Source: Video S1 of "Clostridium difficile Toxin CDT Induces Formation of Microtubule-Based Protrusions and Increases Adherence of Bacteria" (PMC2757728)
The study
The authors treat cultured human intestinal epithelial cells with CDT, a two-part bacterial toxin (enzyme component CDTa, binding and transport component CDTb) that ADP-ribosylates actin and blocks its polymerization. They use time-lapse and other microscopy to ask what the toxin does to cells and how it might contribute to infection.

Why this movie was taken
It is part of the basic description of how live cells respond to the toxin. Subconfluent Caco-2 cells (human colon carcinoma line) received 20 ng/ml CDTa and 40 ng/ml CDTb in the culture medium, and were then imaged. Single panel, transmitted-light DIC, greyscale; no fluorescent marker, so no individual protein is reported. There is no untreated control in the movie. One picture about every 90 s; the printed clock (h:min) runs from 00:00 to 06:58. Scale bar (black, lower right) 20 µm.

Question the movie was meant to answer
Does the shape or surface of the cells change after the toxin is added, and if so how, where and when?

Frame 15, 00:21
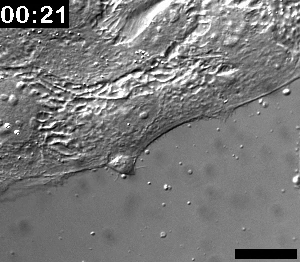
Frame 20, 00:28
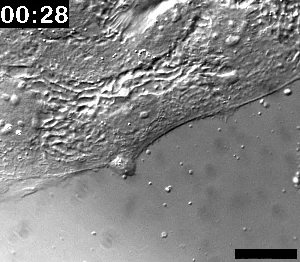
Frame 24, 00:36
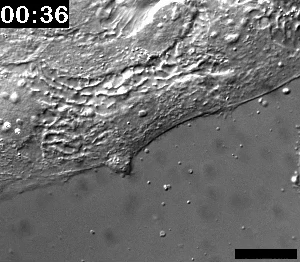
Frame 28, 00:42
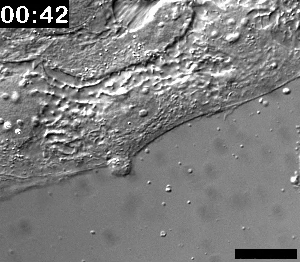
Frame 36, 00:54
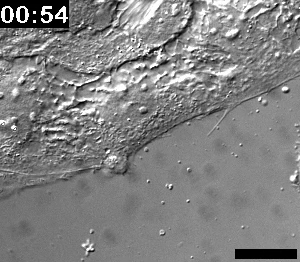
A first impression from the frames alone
The left nucleus appears to rotate as it moves, carrying the granule pair, and later turns partly back. Seen: between about 00:21 and 02:25 the granule pair and a lower nucleolus both swing in the same sense around a bright upper nucleolus, by roughly 20-30 degrees on rough reading of the close-ups. The line joining the two granules also tilts, from about 30 to about 45 degrees, stays near that to about 04:24, and is back near 25 degrees at 06:58. The notes report only translation. Known: nuclei are held by actin and intermediate filaments and can be turned by microtubule motors. Inference: loss of perinuclear actin anchorage may free the nucleus for microtubule motors to turn, with later re-anchoring or elastic return. Co-movement also suggests the granules are attached to the nucleus, in an invagination of it, or at a nearby centrosomal region.

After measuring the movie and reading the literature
A nucleus turns modestly, but never turns back
In gut cells given an actin-blocking toxin, one of three nuclei followed turns by roughly 20 degrees while its cell pulls in, but its later "turning back" is only two bright granules shifting against a nucleus that hardly turns.

The first reader proposed that the left nucleus rotates clockwise between about 00:21 and 02:25, carrying two bright granules, and later turns partly back. Half of this holds, in one of the three nuclei measured. No untreated movie exists and nothing in the film reports a motor, so the cause cannot be tested.

What is seen: four nucleoli turn about 20 degrees clockwise by 02:25, with about 0.4 degree noise and a leave-one-out range of 18-26 degrees. Almost nothing happens before about 00:35; then come a quick step to 00:57, a pause, and a slower rise ending near 02:25. Surface texture agrees with the nucleoli (9.5 and 9.1 degrees, frames 66-96). The middle nucleus stays within about 4 degrees, and the upper-right one, measurable only from frame 66, shows -3 to 0 degrees.

It is not a plain spin. The line between the two upper nucleoli does not turn, that between the lower two turns 11 degrees, and upper-to-lower lines up to 31. Upper nucleoli slide over lower ones, as expected if the nucleus rolls, shears or rounds up. Meanwhile the nucleus moves right, a gap opens at its left and its outline rounds. Cytoplasm beside it turns about 3 degrees while the nucleus turns 12.

The return is not nuclear. The granule line swings back from a peak near 51 degrees to about 20. While it swings by 20 degrees at frames 155-187, nuclear texture turns 1.7 degrees the other way. The method would have seen a return: artificial turns of -20 and -10 degrees were read as -18.8 and -8.5. The granules travel with the nucleus but shift locally; DIC cannot identify them.

The proposed cause, microtubule motors and elastic return, therefore lacks support. Passive rolling during retraction and rounding is the best account (inference), although the early step precedes most of the displacement. Ordinary Caco-2 behaviour is a serious rival: nuclei of untreated isolated cells rotate clockwise at about 50 degrees per hour, needing actin and not microtubules. The slower turn, its late start and the still neighbours count against it. Timing does not decide: actin is partly disrupted at 1 h and largely gone at 2 h (Figure 2), which spans the turn.

The source paper describes protrusions and shrinkage; nuclear rotation was not found in the passages read or in Figures 1, 2, 6, S1, S2 and S5. This is one modest instance of a known behaviour.

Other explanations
(1) Ordinary actomyosin-driven clockwise rotation of Caco-2 nuclei, dying out as actin is lost: about 20%. For: same cell line, same displayed sense; untreated isolated cells rotate about 50 deg/h and latrunculin A stops it (PMC12387757); turning ends near 02:25, and source Figure 2A shows filamentous actin largely gone at 2 h. Against: almost no turn in frames 15-22 when actin should be most intact, much slower (about 12 deg/h), nearby cytoplasm turns far less than the nucleus, 1 of 3 nuclei only, cells are in a colony, and whether the display is mirrored is unknown.
(2) Microtubule motors turning a nucleus freed from actin (first reader): about 10%. For: start (about 00:35-00:57) overlaps the time when Figure 2 shows actin partly modified and disrupted (0.5-1 h) with microtubules still dense around nuclei; nucleus turns relative to cytoplasm. Against: no marker or inhibitor; 2 of 3 nuclei in the same toxin do not turn this way; nocodazole does not affect rotation of untreated Caco-2 nuclei; the elastic return is absent.
(3) Optical parallax, focus or shape change with no real turn: about 15%. For: upper pair does not turn while other lines turn up to 31 deg; nucleoli lose contrast; apparent turns up to 4 deg appear in the comparison nuclei. Against: nucleoli and texture agree (9.1 and 9.5 deg, scale 1.00).

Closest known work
PMC12387757 (opened by passage) is the nearest: nuclei of isolated untreated Caco-2 cells rotate clockwise at about 50 deg/h with the cytoplasm in DIC movies; latrunculin A or jasplakinolide stops it, nocodazole does not. Same: cell line, DIC nuclear landmarks, displayed sense. Differs: isolated cells, no CDT, faster, cytoplasm co-rotates. Left as new: only that one nucleus turned about 20 deg during CDT treatment, with little turning of the cytoplasm beside it.
PMC6237597 (opened by passage): hypothesis paper noting rotational motion of Caco-2 nuclei, apparently actomyosin-driven, during monolayer formation; no toxin.
PMC2757728 (source, opened): no nuclear rotation found.
PMC9688287 (not opened; abstract opening only): CDT modifies actin and Arp2 in Caco-2.
Searches in checks returned nothing closer.

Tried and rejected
A first track of the left granule drifted to another object before frame 40 and was reseeded; frames 35-45 are omitted for that granule. The three-dimensional factorisation gave a non-physical metric with six points and a poorly determined shape with five, so its angles are not used. Stage drift exists (a few px, one jump of about 11 px near frame 221) but translation cannot make rotation; no duplicate frames. The granule line was rejected as a late proxy for nuclear angle. Nucleoli fade after about frame 116 and were not tracked later. The upper-right nucleus could not be used early: its texture track at frames 66-96 is poor.

